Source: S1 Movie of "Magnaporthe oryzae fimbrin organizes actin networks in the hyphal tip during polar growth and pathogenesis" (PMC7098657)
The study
The authors use live-cell super-resolution imaging to look at actin in the hyphae of this filamentous plant pathogen, and test what the actin cross-linking protein fimbrin (MoFim1) does in growth and rice infection by comparing wild type with a MoFim1 knockout.

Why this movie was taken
It is part of the basic description of actin in wild-type vegetative hyphae, before the mutant is examined. The strain (from wild-type isolate Y34) expresses Lifeact-GFP (green), a peptide probe that labels filamentous actin. One hypha in liquid complete medium is shown in a single panel, with no drug treatment. Imaging was on a Zeiss LSM880 with Airyscan detector; whether each frame is a single plane or a projection is not stated for this movie. There are 200 frames; the printed clock (min:s) runs from 0 to 06:38, which works out at about 2 s per frame. Scale bar 5 µm. It is described as representative of 50 mycelia from three experiments.

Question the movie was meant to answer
How is actin distributed in the tip region of a vegetative hypha, and does that distribution change over time?

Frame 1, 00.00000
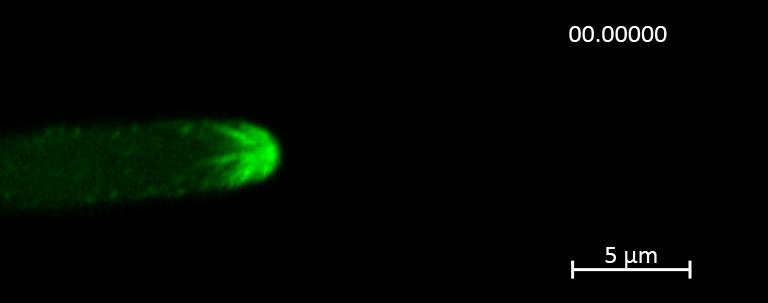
A hypha of the rice blast fungus extends only at its apex, where secretory vesicles deliver new membrane and wall-building enzymes while turgor pushes the soft dome outward. In other filamentous fungi, formins at the apex assemble actin cables, myosin V carries vesicles along them to the Spitzenkörper (the vesicle supply centre), and Arp2/3-built actin patches drive endocytosis, often in a collar just behind the tip. Fimbrin crosslinks filaments in such patches, and sometimes in cables. This untreated wild-type hypha sets the baseline for the knockout: where filamentous actin sits, and whether that arrangement holds or changes over about six and a half minutes.

At the start the hypha is strongly polarised. Lifeact-GFP is concentrated in the apical dome, and several bundles splay backward from it for roughly 3 µm, as expected if filaments are nucleated at the apex and gathered into cables. Behind them, small, faint puncta dot the cortex, probably endocytic patches, but no dense collar stands out. The dim haze in the shank is probably unbound probe or probe on monomeric actin, plus filaments too fine to resolve. The polarised array suggests a tip equipped to grow, but one frame cannot show that it is growing.

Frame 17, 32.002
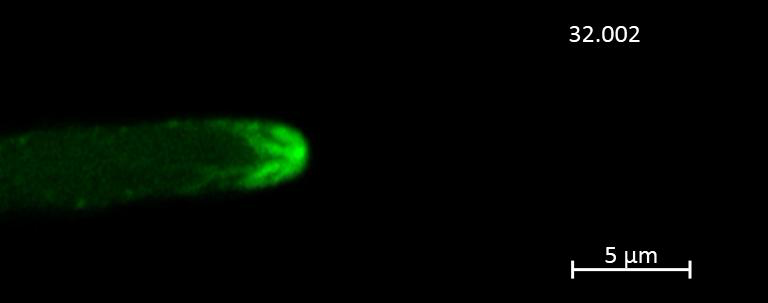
The hypha is growing: its apex advances about 1.2 µm in 32 s, roughly 2.2 µm/min, while the shank behind keeps its outline and shows no obvious slide forward. The actin array travels with the tip, its bundles still reaching only a few micrometres back. To hold that length, filaments probably assemble at the apex and come apart at the rear, although forward transport of the whole array could contribute.

Within this stable zone the bundles rearrange within seconds. The broad apical signal draws into a focus at the pole by about 6–10 s, with bundles converging on it in a V. By 32 s the V has given way to several shorter bundles fanning across the dome, with one faint strand trailing along the flank. The focus lies where a Spitzenkörper would be expected, but Lifeact alone cannot identify one. Cortical puncta also change from frame to frame, consistent with short-lived endocytic patches, though movement out of focus could look the same.

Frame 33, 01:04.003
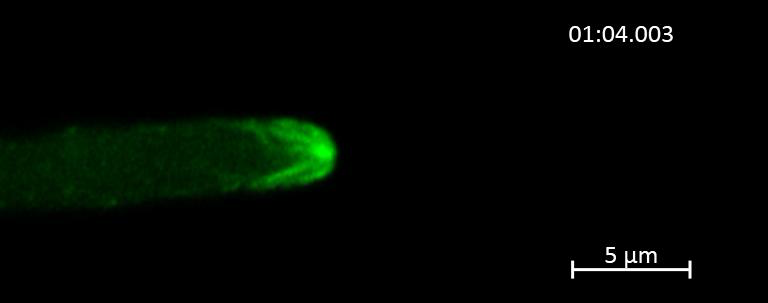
The hypha keeps extending at a steady pace, about 1.2 µm in this 32 s, again near 2.2 µm/min. Its tip advances smoothly while the actin bundles rearrange, so growth does not seem to depend on any one arrangement.

The fan was not an endpoint: by 48 s the bundles again form a V meeting at the pole. One arm then fades into a broader fan, while the bundle along the opposite flank remains recognisable from about 42 to 64 s. It stays connected to the apex as the tip moves roughly 0.8 µm, so new filament is probably added at the apical end, as formins would do, although the bundle could also be carried forward or continually replaced by similar filaments.

From 54 s, filamentous actin gathers into a compact focus just beneath the pole, with bundles radiating from it. In this fungus Lifeact is known to accumulate at the Spitzenkörper, with cables attached to it [PMC10803693]. This focus is therefore probably the Spitzenkörper-associated actin, from which cables could guide vesicles, although no vesicle marker confirms it here. Cortical puncta behind remain sparse.

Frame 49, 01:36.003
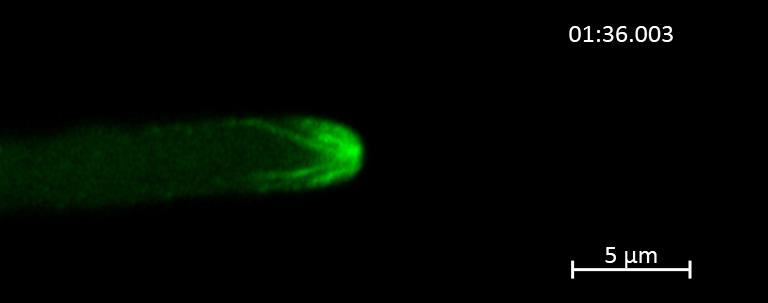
The apical actin organiser loosens and re-forms while growth continues unchanged, with the tip advancing another 1.1 µm in 32 s. The compact focus at the pole spreads across the dome by 1:10 and forms a lopsided crescent by 1:20, heavier on one shoulder. It gathers at the pole again by 1:30, with bundles converging on it. Formin activity may therefore shift around the apical membrane rather than stay at one point, though existing filaments could also be regrouping or moving through the focal plane. The hypha does not visibly turn toward the heavier shoulder, so this brief asymmetry does not redirect growth.

From about 1:14 to 1:30, one flank bundle splits toward its rear into strands that join nearer the apex, as if separate filaments are being gathered into a cable. Crosslinking by fimbrin could contribute, but is not tested here. By 1:36 the opposite arm forms a continuous cable reaching about 5 µm back, longer than most bundles in the dome.

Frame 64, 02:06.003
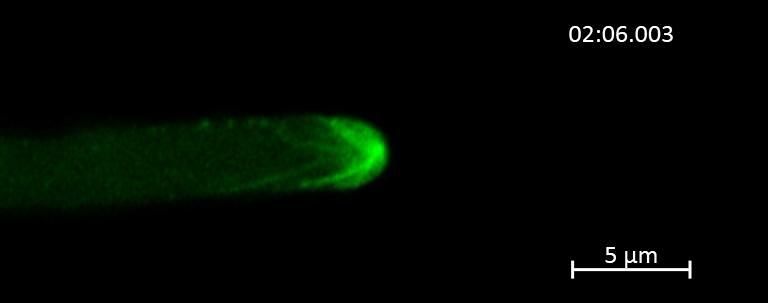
The apical actin organiser now holds for longer: filamentous actin stays focused at the pole from about 1:40, becomes a compact spot at 1:52–2:00, then broadens into a crescent by 2:06. The tip advances about 1 µm in 30 s, so growth remains near 2.1 µm/min whether actin is focused or spread.

The two flank cables show different movements. On one, between 1:36 and 1:56, the rear stays near the same cortical site while the front remains joined to the advancing apex, roughly 0.7 µm farther on. This favours filament addition at the apical end over forward transport. The cable bows, then fades by 2:06, through disassembly or loss of focus.

On the other, a brighter stretch of actin moves rearward about 1 µm between 1:48 and 2:06, roughly 0.06 µm/s, although the cable is still joined to the apical array. The study's own close-up of this interval labels it an actin patch transported along the cable. Rearward flow of the cable itself would look the same: assembly at the tip is thought to drive such flow in fission yeast [PMC2605553]. By 2:06 this cable is a faint strand reaching about 6 µm back. A short row of cortical puncta, probably endocytic patches, appears on the first flank, 5–8 µm behind the tip.

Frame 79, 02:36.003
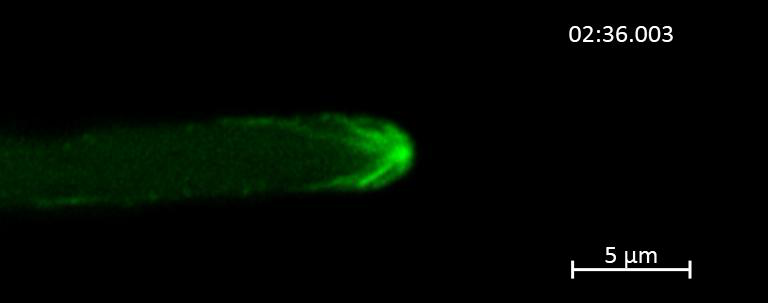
The hypha sheds an actin cable rearward. At 2:06 a strand trails from the apical array along one flank. By 2:10–2:12 a gap separates it from the array. The freed strand bows off the cortex at 2:14–2:20, straightens along it by 2:22, and travels back, its front end retreating about 6.5–7 µm by 2:36. Its speed is uneven, about 0.2 µm/s at first, near 0.5 µm/s around 2:18–2:24, then about 0.2 again. Neither the shank nor the cortical puncta the strand passes slide back with it, so the cortex itself is not flowing. If the strand's barbed ends face the apex, as expected for apical formins, cortex-associated myosin could push it pointed end first; cytoplasmic flow remains possible. In Aspergillus nidulans, pieces of severed peripheral actin cables also move away from the tip, by an unknown mechanism [PMC12422587].

On the opposite flank, a cable lengthens to about 8 µm behind the pole, its rear end extending backward while the tip advances. Apical assembly feeding filament rearward fits, so the fixed rear end seen earlier is not the rule.

The crescent condenses into a focus by 2:16 and holds, with bundles converging on it, while growth stays near 2.1 µm/min.

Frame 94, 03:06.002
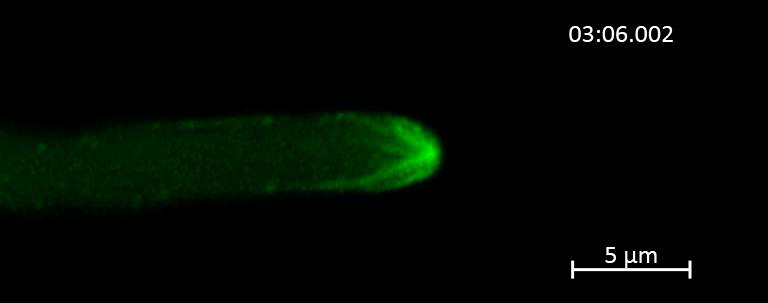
Cable release happens a second time: the other long cable now separates from the apical array and moves rearward. It still reaches the array at 2:36, but by about 2:46 a gap opens along that flank. The detached strand drifts back along the cortex at roughly 0.1 µm/s, both ends retreating 1–1.5 µm. From about 2:56 its rear end stops, and the strand fades where it lies, faint and broken by 3:06. The first cable keeps moving away at about 0.2 µm/s and leaves view by 2:56. Its continued travel strengthens the case for transport over a chance succession of bundles. The two flanks' different speeds, and the stop on one of them, argue against one uniform flow; cortical myosin could move each cable separately, while severing or disassembly near the array may free them.

The apical organiser persists throughout, with filaments fanning from it, fraying into short strands on one flank near 2:56, then regrouping into a V. Probably, continued nucleation replaces the filaments lost. The tip advances about 1.2 µm, so shedding cables does not slow growth.

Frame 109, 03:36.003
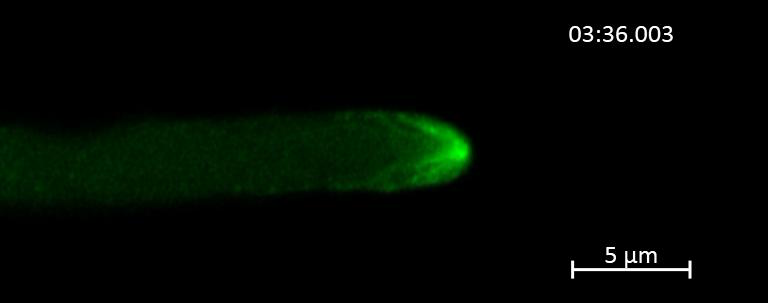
The apical actin organiser is now at its steadiest: a compact focus stays beneath the pole throughout these 30 s without opening into a crescent, while the bundles it anchors keep changing. Nucleation, or clustering of filaments, probably continues at this site as individual filaments turn over. The tip advances about 1.2 µm, again with no pause.

From 3:16, a stout bundle occupies one shoulder. Its rear stays near the same cortical position while the apex moves on about 0.8 µm, so it lengthens from roughly 2 to 3 µm. This again favours filament addition at the apical end, though its blurred rear and possible replacement by similar filaments limit the inference. On the opposite flank, bundles separate behind the focus and the long trailing cable dims. Unlike the earlier two, it shows no clear detached piece moving rearward, so disassembly or loss of focus fits better than shedding. The earlier strand remnants also fade, so cable release is intermittent at most.

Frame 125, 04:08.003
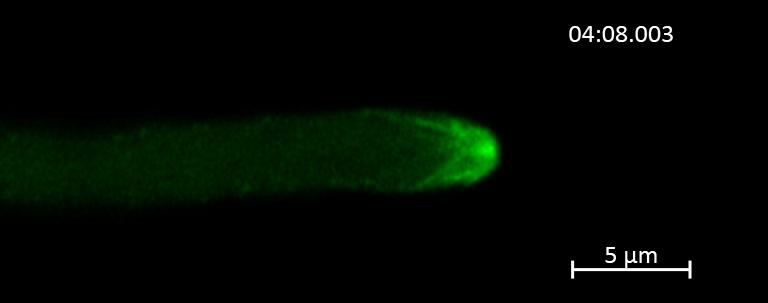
The apical actin organiser keeps rebuilding its bundles from one site at the pole. The focus loosens briefly near 3:52 and again around 4:02, without opening into a crescent, while the tip advances another 1.2 µm in 32 s. A stout bundle extends from the focus into the central cytoplasm at 3:42, frays by 3:46 and is lost among a fan of fine strands by 3:52. Cytoplasmic bundles may turn over quickly, though one could also tilt out of focus.

The flank bundles last longer. From about 3:52 to 4:08, a bundle on each side keeps its rear near the same cortical site while the apex moves on roughly 0.6 µm, so both lengthen to about 3.5 µm. Paired elongation strengthens the case for filament addition at the apex, with the rear perhaps held by cortical attachment, although replacement or sliding of filaments remains possible. No detached cable travels rearward, so shedding still looks occasional.

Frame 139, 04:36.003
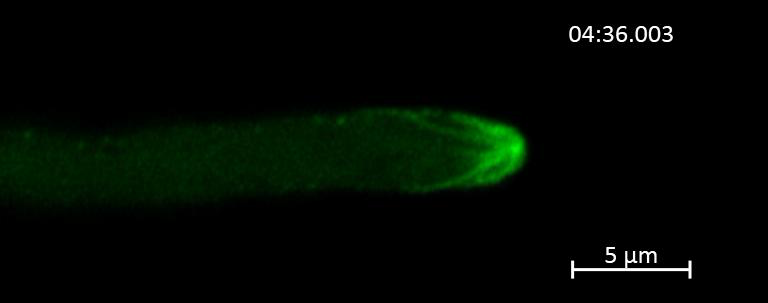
The paired flank bundles keep lengthening, so filament addition at the apex now looks like a sustained process. Since 4:08 the tip has advanced about 1.1 µm in 28 s, much as before, while the rear of each bundle stays within a few tenths of a micrometre of its cortical site. Both now reach about 5 µm back or slightly more, still joined to the apex. One thins into a fine, nearly straight cable, most continuous near 4:32. Its rear creeps slightly backward early on, so anchorage may be loose, or faint filaments may come into focus. Neither detaches.

Nearer the pole, filaments reorganise faster. The focus broadens at 4:12, tightens by 4:18–4:22, and stays as a convergence point. On one shoulder, bundles separate around a filament-poor gap from about 4:18 to 4:26, then draw into several closely spaced strands by 4:36, perhaps through crosslinking or zippering. Puncta remain sparse along the shank, with no dense collar.

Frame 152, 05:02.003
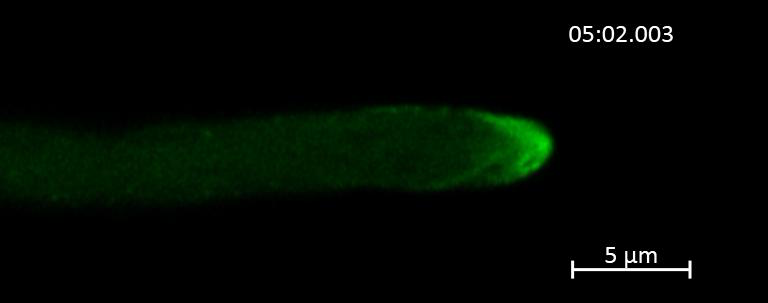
The flank cables now stop lengthening and are lost where they lie, while the tip keeps growing. One cable becomes beaded and discontinuous between about 4:40 and 4:48, leaving only faint cortical signal, and a finer strand beside it vanishes too. No detached piece travels rearward, so severing and depolymerisation, perhaps by cofilin, fit better than shedding. The opposite cable lasts longer: its rear stays near the same cortical site until about 4:58, when it reaches nearly 6 µm back, then it dims. Some of that last dimming could be focus, since filaments throughout the apex look less sharp by 5:02.

The apical focus persists, so the organiser outlasts the cables it feeds. On one shoulder, filaments separate into finger-like bundles by 4:48–4:54 and merge again by 5:02. The tip advances about 1.1 µm in 26 s, near 2.6 µm/min and if anything slightly faster than before, so growth does not require the long cables to remain intact.

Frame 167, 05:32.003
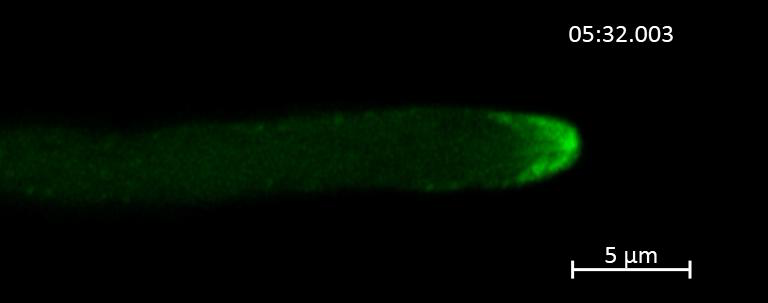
The hypha keeps growing on a short actin array, with the long flank cables not rebuilt. The tip advances about 1.2 µm in 30 s, near 2.3 µm/min, so losing the long cables brings no clear slowing. Filaments in the dome look sharper again from 5:08, yet the last long strand only fades further in place. This supports real disassembly over loss of focus, leaving faint cortical puncta that could be cable remnants or endocytic patches.

The apical focus persists and is compact at 5:16 and again by 5:28–5:32, with fine strands fanning from it. On one shoulder, a thick bundle frays into separate strands by 5:16, then gathers into a short, stout bundle by 5:28, so bundling there looks reversible. On the opposite flank, the bundle's rear stays near one cortical site from about 5:12 while the apex moves on roughly 0.7 µm. Its middle dims by 5:32, perhaps as filaments thin or sever, but no piece has yet moved rearward.

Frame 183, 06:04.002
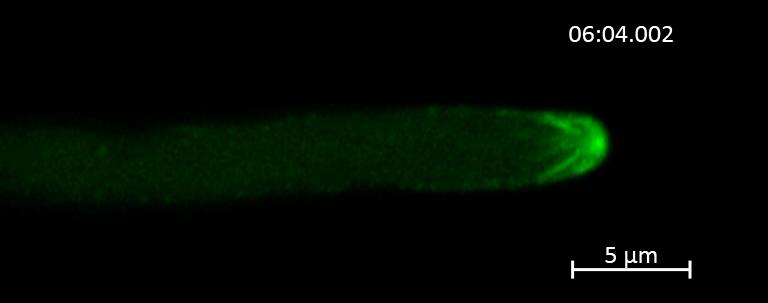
The apical array now turns over differently on its two flanks while growth stays steady, the tip advancing about 1.2 µm in 32 s (near 2.2 µm/min). On one flank, the bundle keeps its rear near the same cortical site until about 5:58, lengthening from roughly 4 to 4.5 µm as the apex moves on, again as apical filament addition predicts. By 6:04 its rear third has faded to a faint trace in place. No piece moves back, so local severing or depolymerisation fits better than shedding.

On the opposite shoulder, the stout bundle opens into parallel strands by 5:42–5:48, draws together by 5:58 and separates again by 6:04. Its rear follows the tip, holding its length near 3 µm, so assembly and loss are probably closer to balance there. The repeated splitting supports reversible bundling, perhaps through transient crosslinks.

The polar focus spreads into a cap around 5:54–5:58, then tightens again, so the organiser persists. Cortical puncta remain sparse.

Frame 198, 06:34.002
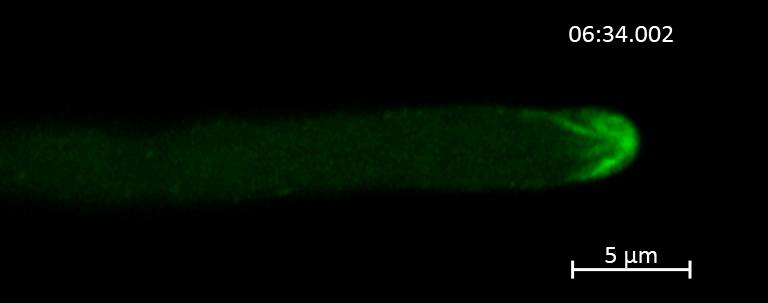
The hypha ends as it began, growing behind a polarised actin array whose two flanks again turn over differently. The tip advances about 1.3 µm in 30 s (near 2.6 µm/min, within the scatter of earlier estimates). The flank bundle that lost its rear third rebuilds: its rear creeps forward only 0.3–0.4 µm, so it lengthens from about 2.7 to 3.7 µm, again as apical filament addition predicts. From 6:14 to 6:28 it sharpens into a cable angling inward from the cortex toward the pole, separate from the shoulder's cortical filaments, perhaps through crosslinking.

On the opposite shoulder, the bundle's rear keeps pace with the tip, holding its length near 3 µm. Its strands separate by 6:14–6:24, then merge by 6:34, supporting reversible bundling. The polar focus spreads and re-forms, while cortical puncta stay few.

For the wild-type baseline, then, the location of apical actin is stable, but its bundles are remodelled within seconds to tens of seconds.

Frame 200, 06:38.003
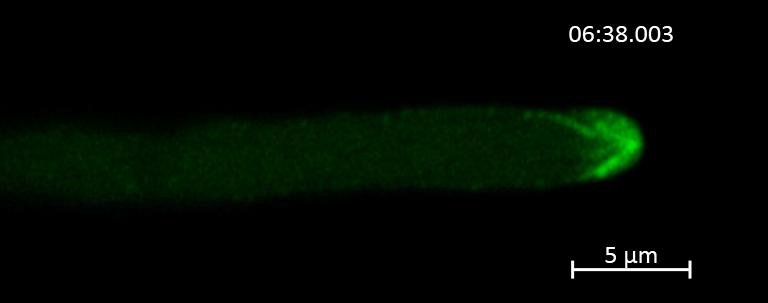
The apical organiser tightens once more in these last 4 s. Filamentous actin that was spread along the dome draws into a compact point at the pole, and the bundles from both flanks converge on it in a V. The strands on one shoulder, merged at 6:34, stay together as one stout bundle. The opposite cable keeps its rear near the same cortical site but becomes fainter and slightly beaded there, which could be early severing or just filaments near the detection limit. The tip advances about 0.15 µm, consistent with the established growth rate.

The wild-type baseline is therefore a persistent actin organiser that travels with the growing apex while its bundles lengthen, split, merge and disappear. Apical nucleation with reversible crosslinking and disassembly behind would explain this, probably keeping vesicle delivery aimed at the pole, but this movie shows neither the vesicles nor fimbrin. Whether fimbrin sustains the bundling is the question for the knockout.

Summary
The hypha grows only at its tip, carrying a polarised actin array forward with the apex. It advanced about 15.1 µm in 6 min 38 s, near 2.3 µm/min, without a visible pause. Filamentous actin, reported by Lifeact-GFP, stayed concentrated in the apical dome. It alternated between a broad cap or crescent (0:00, 2:06) and a compact polar focus with converging bundles (steadiest 3:06–3:36, again at 6:38). The focus is probably Spitzenkörper-associated actin, since Lifeact accumulates there in this fungus, with cables attached [PMC10803693]. Bundles split and merged within seconds to tens of seconds.

Longer flank cables reached 5–8 µm back. On one, a bright stretch of actin moved rearward while the cable was still attached (1:48–2:06). That cable then broke free and travelled away, and a second followed for a short distance (2:06–3:06). Later cables lengthened while their rears stayed nearly fixed (3:52–4:36), then faded in place (4:40–5:32). Together these favour filament addition at the apex, probably by formins, with rearward movement of some filaments and disassembly behind. In other fungi such cables carry secretory vesicles toward the tip; that is a likely role here, but no vesicles were labelled. Cortical puncta, probably endocytic patches, were faint and sparse.

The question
Filamentous actin is strongly polarised: brightest in the apical dome, with bundles usually reaching about 3–5 µm back, occasional longer cables, and few cortical puncta along the shank. This location holds throughout (0:00, 2:06, 3:36, 5:32, 6:38), but the arrangement changes continually. The crescent at 2:06 becomes a tight focus and V by 3:36, a shorter fanned array at 5:32, and a V with one longer flank cable at 6:38.

The movie answers both parts clearly for this hypha. It answers only partly how the changes arise, because filaments leaving focus, sliding or being replaced could mimic some of them. The probe may also matter: in Aspergillus nidulans, cables seen with Lifeact elongated several times more slowly than those seen with tropomyosin [PMC4860496]. How typical this hypha is rests on the authors' 50 mycelia.

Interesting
Two cables detached and moved rearward. The first changed speed, about 0.2, then 0.5, then 0.2 µm/s, past cortical puncta that did not move; the second drifted at about 0.1 µm/s and stalled near 2:56. Cortical myosin could drive them after severing. Actin cable fragments also travel away from the tip in A. nidulans, by an unknown mechanism [PMC12422587]. I am confident of the movement but not of its cause. Photobleaching marks on cables, cytoplasmic tracers and myosin inhibition would separate transport from flow.

Growth stayed near 2.1–2.6 µm/min whether actin was focused, spread or without long cables. Stored vesicles or short filaments may buffer delivery. I am fairly sure that no large coupling shows, but small changes would escape this measurement. Imaging Lifeact with a vesicle marker, with frame-by-frame speed correlation, would test it.

No dense subapical patch collar stood out here, but this is probably a limit of the view rather than of the cell. Puncta were somewhat more frequent 6–8 µm behind the tip than farther back. The study's 3D reconstruction of another hypha shows them crowding the cortex just behind the apical bundles, and MoFim1 forms a subapical collar as well as labelling the Spitzenkörper region [PMC10803693]. Bright shoulder bundles may hide part of such a collar. Time-lapse z-stacks with MoFim1 and FM4-64 uptake would show whether these patches are endocytic.

